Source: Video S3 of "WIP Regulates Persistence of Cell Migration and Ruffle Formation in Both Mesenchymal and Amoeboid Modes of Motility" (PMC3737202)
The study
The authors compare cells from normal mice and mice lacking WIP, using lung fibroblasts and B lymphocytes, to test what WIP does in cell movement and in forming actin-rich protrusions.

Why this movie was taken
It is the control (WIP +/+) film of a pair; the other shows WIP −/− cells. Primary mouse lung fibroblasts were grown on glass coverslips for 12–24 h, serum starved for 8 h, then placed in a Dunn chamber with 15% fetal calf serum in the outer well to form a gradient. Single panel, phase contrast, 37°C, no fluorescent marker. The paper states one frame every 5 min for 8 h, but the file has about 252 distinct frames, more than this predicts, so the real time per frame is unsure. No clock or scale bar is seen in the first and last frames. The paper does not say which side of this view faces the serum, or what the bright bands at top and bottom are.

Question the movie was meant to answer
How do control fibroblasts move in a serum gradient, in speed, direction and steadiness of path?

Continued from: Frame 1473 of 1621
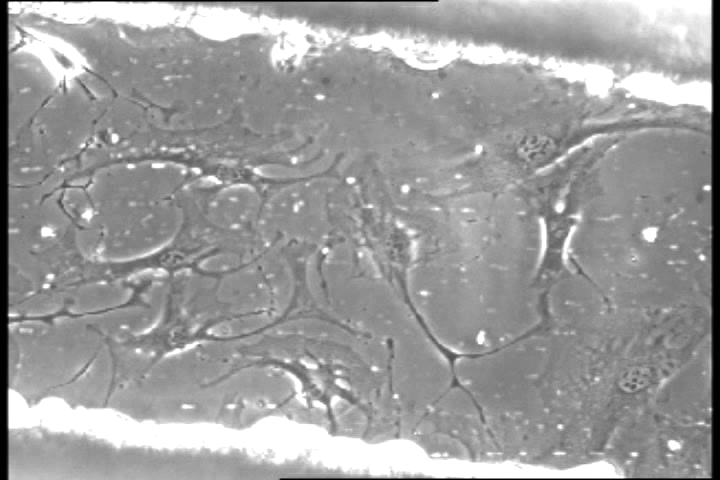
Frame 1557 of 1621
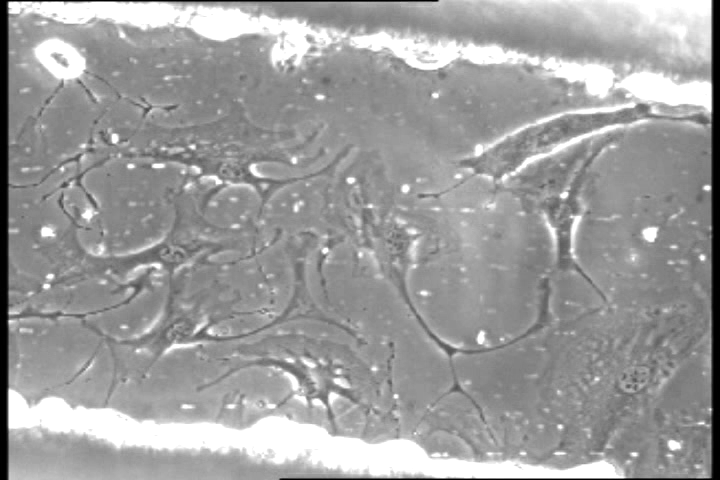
The nucleolus-rich fibroblast abruptly gives up its spread shape, probably because it is entering mitosis. Its nucleoli blur first and the nucleus turns granular as its lower edge becomes scalloped; then, within one camera step at the end, its broad sheet collapses into a thick, phase-bright spindle with fibres left on the glass. Nucleolar breakdown, chromatin condensation and Rho-driven cortical contraction would explain that order, although thickening cytoplasm could also hide the nucleoli, and a strong migratory retraction remains possible.

The stellate cell beneath it makes one of its largest moves so far, carrying its nucleus about 0.8 of a nuclear length toward the upper arm as its waist slims. Most of this advance comes before the neighbour collapses, so the neighbour's retraction did not start it. The link to the central cell's Y thins to an apparent gap, while the side arm holds.

The cell at the other end of the same bright band rounds progressively into a bright oval with a darker centre, still held by branched retraction fibres. This makes a rear retraction less likely and mitotic rounding more so, but detachment is not excluded without visible chromosomes or division. The central cell's nucleus stays put.

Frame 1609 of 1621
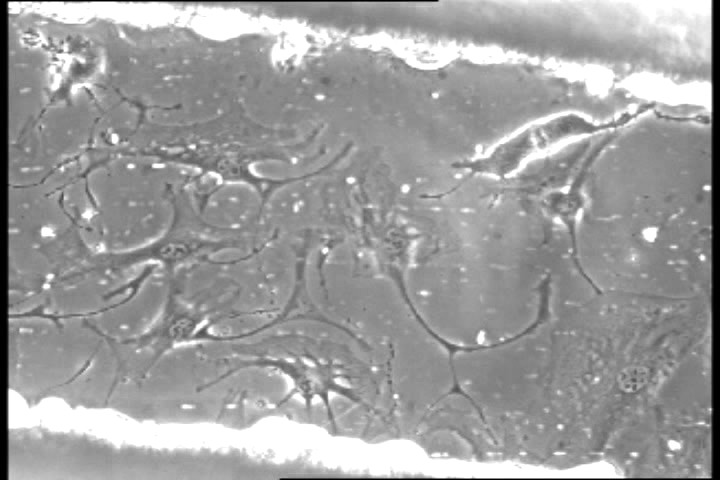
The two fibroblasts that gathered themselves up now take different courses. The nucleolus-rich cell shortens into a compact, phase-bright spindle, and a bar flanked by paler zones appears across its middle. This is probably a metaphase plate in a spindle region cleared of organelles, which strengthens the mitosis reading, but no chromosome separation or furrow is seen. Its process along the bright band thins to a beaded retraction fibre.

The cell at the other end of that band becomes rounder, then abruptly throws out dark, knobbly protrusions from one side and finally loses most of its brightness as a ragged, fragmented-looking mass. It had stayed phase-bright for about six camera images, roughly half an hour, which would fit a mitosis. Blebbing while its cortex relaxes and respreads after division could do this, but without two clear daughters, apoptotic blebbing and collapse are equally plausible; my lean toward mitosis for it was too strong.

The stellate cell drains its waist into the body, leaving a thread as the side arm, while its nucleus shifts about another third of a nuclear length toward the upper arm, so its advance and rear retraction continue. The central cell's nucleus stays put.

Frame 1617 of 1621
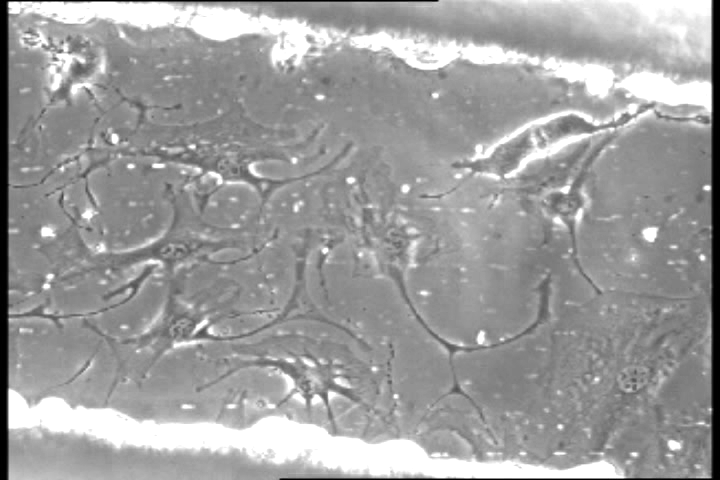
The fibroblasts show no visible change here: nuclei, taut arms and the fine retraction fibres all hold their places. Every camera image in this film is held for about 18 file frames, and this is the last one, so the stillness cannot be read as arrest.

The film therefore ends with its late events unresolved. The nucleolus-rich cell still has a bar across its compact spindle-shaped body, consistent with metaphase, but no separating chromosomes or furrow. The ragged cell at the other end of the same band neither respreads nor forms daughters, so death and a disturbed division exit both remain possible. The isolated cell is still strung between its anchors.

Over the whole film, these WIP-intact cells protruded actively and travelled in interrupted steps, probably limited by slow rear release. Every nucleus that can be followed ended nearer the upper bright band than it began, from barely half a nuclear length to five, and none ended nearer the lower one. That is a shared lean, but with the serum side unknown it cannot be called chemotaxis. About 90 images at the stated 5-minute interval make roughly 7.5 hours, so the fastest cell, the stellate one, averaged about three-quarters of a nuclear length per hour.

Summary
WIP-intact fibroblasts crawled by spreading thin lamellae, probably driven by actin, while contraction drew the body forward and thinned the anchored rear. The file holds about 90 camera images, each shown for roughly 18 file frames; at the paper's 5-minute interval that is about 7.5 hours, close to the stated 8. The other apparent frames are blends, and the brief clock counts playback. The stellate cell carried its nucleus about five and a half nuclear lengths, almost all of it after frame 769 and without a stop from then on. The round-window cell advanced between three and four, slowly but continuously, fastest from 1225 to 1397. The isolated cell made about three: toward the upper band by 341, then along the lane from 1137 to 1397. The central cell crept nearly three toward its fan, mostly early, and its opposite end was stretched into the anchored Y. Late on, two cells near the upper band gathered up. One rounded from 1473, stayed bright for about half an hour and ended ragged; the nucleolus-rich cell collapsed by 1557 and showed a metaphase-like bar by 1609.

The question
Partly answered. Speed: the stellate cell averaged about 0.75 nuclear lengths per hour, and 1.2 after frame 769. If a nucleus is about 15 µm, a guess, that faster phase is near 0.3 µm/min, below the 0.42–1.25 µm/min reported for fibroblasts in Dunn chambers [PMC3001854]. Direction: all nine nuclei that can be followed end nearer the upper bright band, the stellate, round-window, isolated, crowded spindle and central cells clearly, the large flat and nucleolus-rich cells only slightly. Fixed debris stays in place, so this is not field drift. Steadiness: net distance over path length is about 0.9 for the stellate cell and 0.8 for the round-window cell, but only 0.6 for the isolated cell. The shared lean fits chemotaxis, but the serum side is unknown and crowding at the opposite band could drive spreading outward. In the paired WIP −/− film, of similar length, one cell crosses most of the way toward the opposite band, one wanders out and back, and the other three followed shift much less, by eye. That looks less uniform, but five cells cannot establish WIP's role.

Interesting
First, nuclei advance while thin tails stay anchored (central cell, 5–1617; isolated cell, 1137–1397). Slow adhesion turnover may limit speed more than protrusion does. Moderate confidence; label paxillin and test mild myosin II or FAK inhibition, tracking nuclei and tail release.

Second, the stellate cell stays almost in place for the first half, then advances steadily beneath the nucleolus-rich cell. Most of its travel comes before that neighbour collapses at about 1557, so the neighbour's retraction cannot have started it, and overlap did not stop it. Losing its competing lower and side arms (469–769) came first and may have let one front win. The order is clear, the cause a guess; label membrane and adhesions and test whether removing one arm starts a step.

Third, two cells round up late. Serum after starvation could be promoting division, although 8 h of starvation may not synchronise cells, and the other cell may instead be dying. Mitosis is moderately likely for the nucleolus-rich cell and uncertain for the ragged one; film longer with a histone marker and a caspase reporter.

